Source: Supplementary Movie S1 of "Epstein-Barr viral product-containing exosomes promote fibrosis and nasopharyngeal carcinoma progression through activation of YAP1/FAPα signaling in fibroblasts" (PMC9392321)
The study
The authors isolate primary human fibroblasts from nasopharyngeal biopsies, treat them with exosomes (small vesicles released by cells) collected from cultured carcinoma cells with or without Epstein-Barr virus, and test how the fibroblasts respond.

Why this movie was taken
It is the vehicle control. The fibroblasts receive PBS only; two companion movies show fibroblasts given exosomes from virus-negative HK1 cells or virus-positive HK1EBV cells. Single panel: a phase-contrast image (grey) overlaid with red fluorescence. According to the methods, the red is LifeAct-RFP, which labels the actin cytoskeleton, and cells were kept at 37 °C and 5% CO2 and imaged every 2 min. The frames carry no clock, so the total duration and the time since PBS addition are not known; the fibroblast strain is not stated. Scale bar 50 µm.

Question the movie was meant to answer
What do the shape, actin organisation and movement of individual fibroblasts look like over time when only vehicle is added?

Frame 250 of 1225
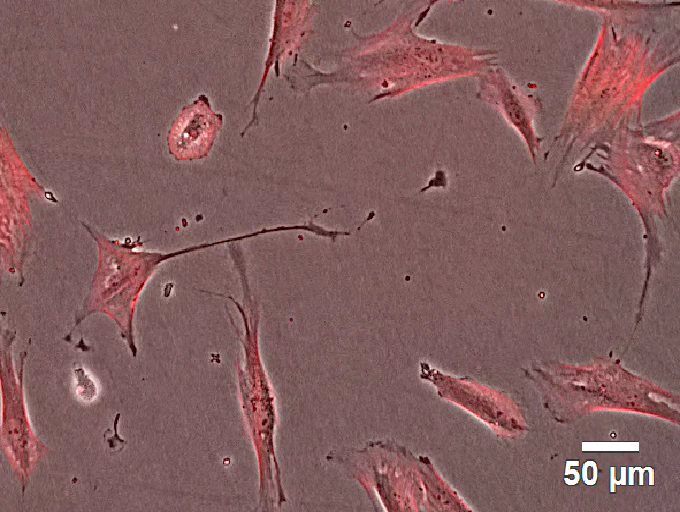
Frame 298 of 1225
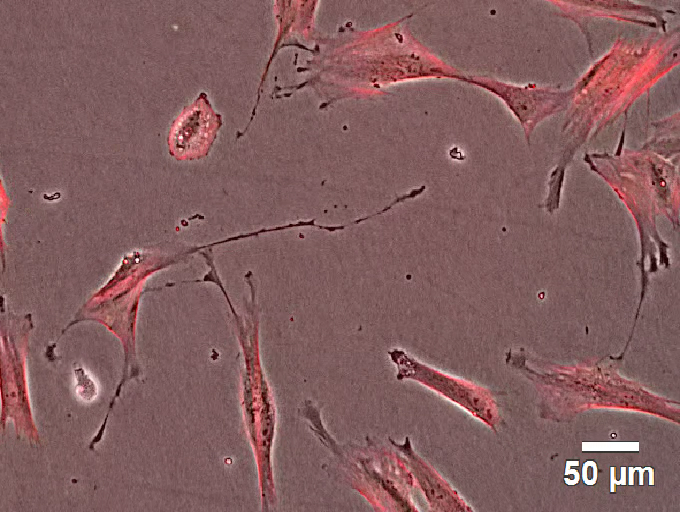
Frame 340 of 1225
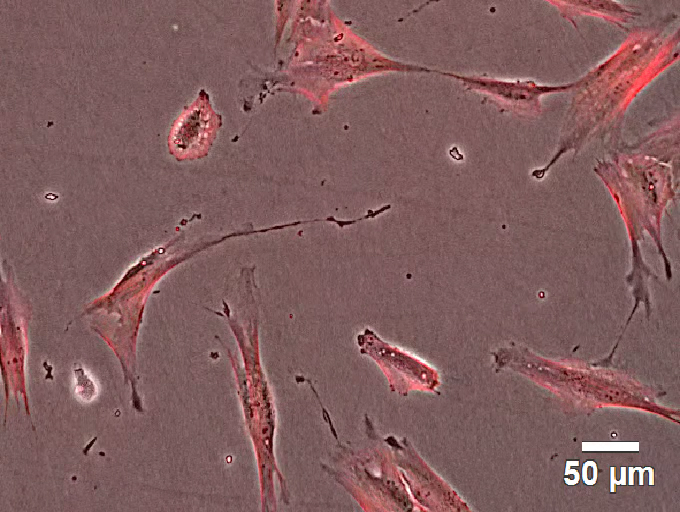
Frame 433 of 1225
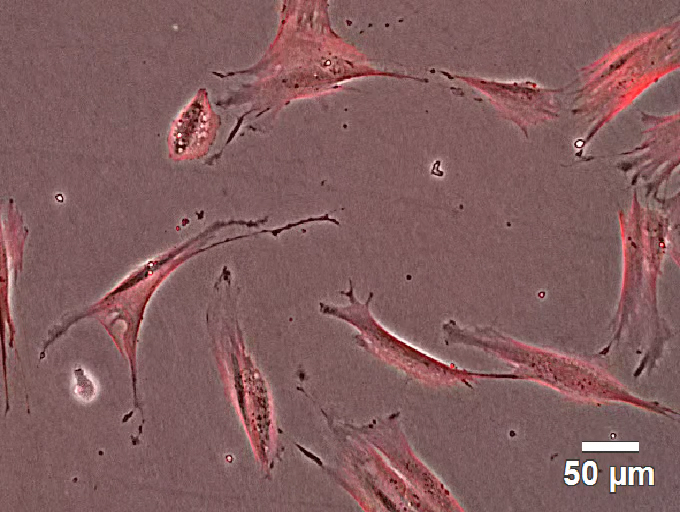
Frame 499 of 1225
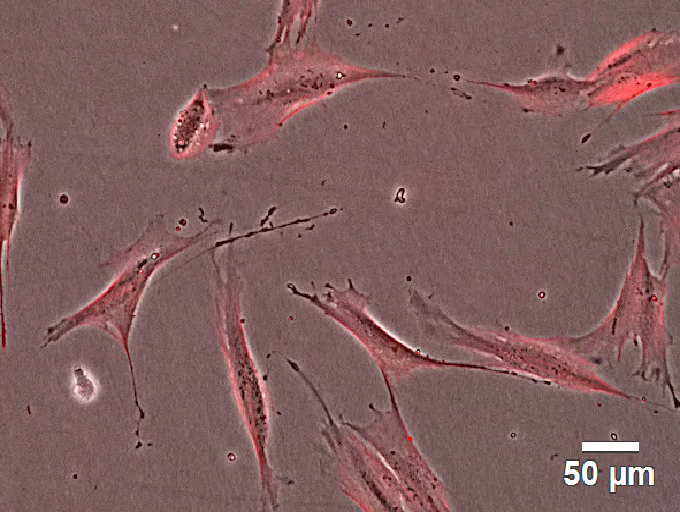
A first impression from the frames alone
A fragment left by one fibroblast's bridge may be picked up and internalised by another fibroblast. Seen: when the central fibroblast's bridge parts, a compact particle stays near its end (about frames 250-350). It barely moves for more than 150 frames, then drifts toward the left cluster cell (about 499-665). By frame 700 it lies on that cell's outstretched process and has moved roughly 25 µm toward the body since frame 665. After the process shortens, a round phase-bright body with a rim appears inside that end of the cell (about 735) and travels with it to about 945. Inference: the process captured the particle, carried it rearward and engulfed it. The notes treat remnants only as left on the substrate, so cell-to-cell transfer of a shed piece would be new for this movie. It also bears on an exosome study, because it would occur with vehicle alone. Sampling gaps mean the particle and the vacuole may be different objects.

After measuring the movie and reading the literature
A fibroblast appears to swallow another's shed tip
In one event, a living fibroblast loses the tip of a process while touching a neighbour, the roughly 8 µm fragment sits on the dish for about 17 hours, and a third fibroblast then sweeps it up and appears to enclose it in a vacuole that lasts for hours.

Fibroblasts leave pieces of themselves behind as they move. The question was whether one such piece, shed in the vehicle-control movie, was really swallowed by another cell. What cannot be tested comes first: there is no z-stack, membrane dye, lysosome marker or separate donor label, so closure of the vacuole, digestion and cargo transfer stay inferred. The one label present does not help, because the fragment's weak red signal is matched or exceeded by other dark spots.

The sequence itself is seen once, complete. The left process of the central fibroblast advances on a broad neighbour; its tip condenses into a lump on a thin strand (frames 166-172) and ends up strung between the two cells. Both strands are gone by about 290. The donor lives on. The fragment was found in 158 of 158 decoded frames from 205 to 676. It changes shape, rounds up by 475, is about 8.3 µm across, and shifts toward the donor along a fine strand at 523-529.

Nearly 17 hours after its birth, assuming 2 min frames, a process of the left cluster cell touches it (673-676). All 32 decoded frames from 673 to 766 show a single object: it rides rearward on the process, reaches its base at 718-721, is wrapped in folds at 724-733 and is a rimmed body in the cell outline from 736. It then travels with the cell, becomes very bright at 868-958, and collapses to a small granule by 970. Uptake is the simplest reading; fluid-like lucencies during wrapping allow macropinocytosis to contribute.

Uptake is not the rule. Of four free bodies followed, one was enclosed, one was captured but stayed outside, and two were never taken. The captured one is in S3, where a red process piece reaches out and draws a shed body to its tip. S2 showed no case. My automated search missed the known event, so frequency is unknown.

The paper does not mention it; Figs 3, 4, 5 and Supplementary Fig. S3 do not show it. The nearest opened paper reports migrasomes engulfed by surrounding cells. Very large fibroblast vesicles, midbody uptake and fibroblasts eating dead cells supply the other parts. What remains new is the combination in a single event: a large process tip, cut off at a contact, kept for most of a day and then picked up by a third fibroblast.

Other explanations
1) Particle and vacuole are different objects: about 4%. Against: all decoded frames 673-766 show one object and nothing left outside.

2) Stuck on the upper or lower surface, never enclosed: about 15%. For: no z; the S3 body that was captured stays outside. Against: wrapping folds, changed optics, position deep in the cell, collapse to a granule.

3) The bright vacuole is mainly a macropinosome formed with or beside the fragment: about 30% as a contribution, since bright lucencies accompany the fragment at 724-739 and 763-784. This changes the mode of uptake, not the pickup.

4) Unrelated debris: about 4%. Against: tracked from the process.

5) Fragment from the broad neighbour, or mixed: about 15%. The lump first condenses on the central cell's tip before contact (166-169), but it is then strung between both cells.

6) Display, drift or splice artefact: under 2%. No repeats; static spots stay fixed while the particle moves.

7) Midbody remnant: unlikely; no division precedes it in the frames viewed and it is much larger than a midbody (established knowledge).

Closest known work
Nearest: PMC8026638 (opened): migrasomes on retraction fibres; it says intact migrasomes are frequently seen engulfed by surrounding cells, and shows mRNA and protein transfer. Same: a shed piece of a living cell taken up by another. Left as new: one 8 µm body from a lamellar tip at cell contact, with about 17 h between shedding and pickup, and no cargo evidence here.

PMC9023195 (opened passages): migrasome review; 0.5-3 µm in NRK cells, made by fibroblast lines too, taken up by neighbours. Differs in size and site.

PMC11906356 (opened passages): blebbisomes up to 20 µm, no definable nucleus, released by normal fibroblasts. Same size class and source; the fragment's shape changes at 286-412 would fit, though sustained blebbing was not tested. The passages read do not describe a fibroblast engulfing one.

PMC6639393 (opened passages): midbodies taken up by HeLa cells by actin-rich protrusions into membrane-bound bodies, 57% of 14 still visible at 16 h. Same mode; cargo, size and cell type differ.

PMC6695441 (opened passages): 21 normal cell lines including primary fibroblasts engulf other cells, mostly tested with necrotic ones. Same eater; whole dead cells rather than a process tip.

PMC7994562 (abstract only): midbody remnants engulfed by non-sister cells.

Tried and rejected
Against the reading, or uninformative: (a) the other shed tip of the same donor is free to the last frame although cells come close. (b) In S3 one captured body stays outside and another free body is never taken. (c) LifeAct red in the fragment is not specific: other dark spots are as red or redder; the R/G ratio is invalid because it rises whenever grey is low. (d) The automated search for free compact objects timed out or returned nothing, then ran on sampled frames but failed to return the known fragment as a track, so its silence is not evidence of absence. (e) The first tracker merged fragment and background; the replacement jumps in area while the body is bright, and its last control loop crashed on an undecoded frame. (f) The automatic vacuole follower wandered to other bright structures between about 790 and 922; its numbers are not used and the 931 value in a check missed the body because of a wrong hand position. (g) Large debris at lower left is moved and overlaid by the central fibroblast but not clearly taken in.

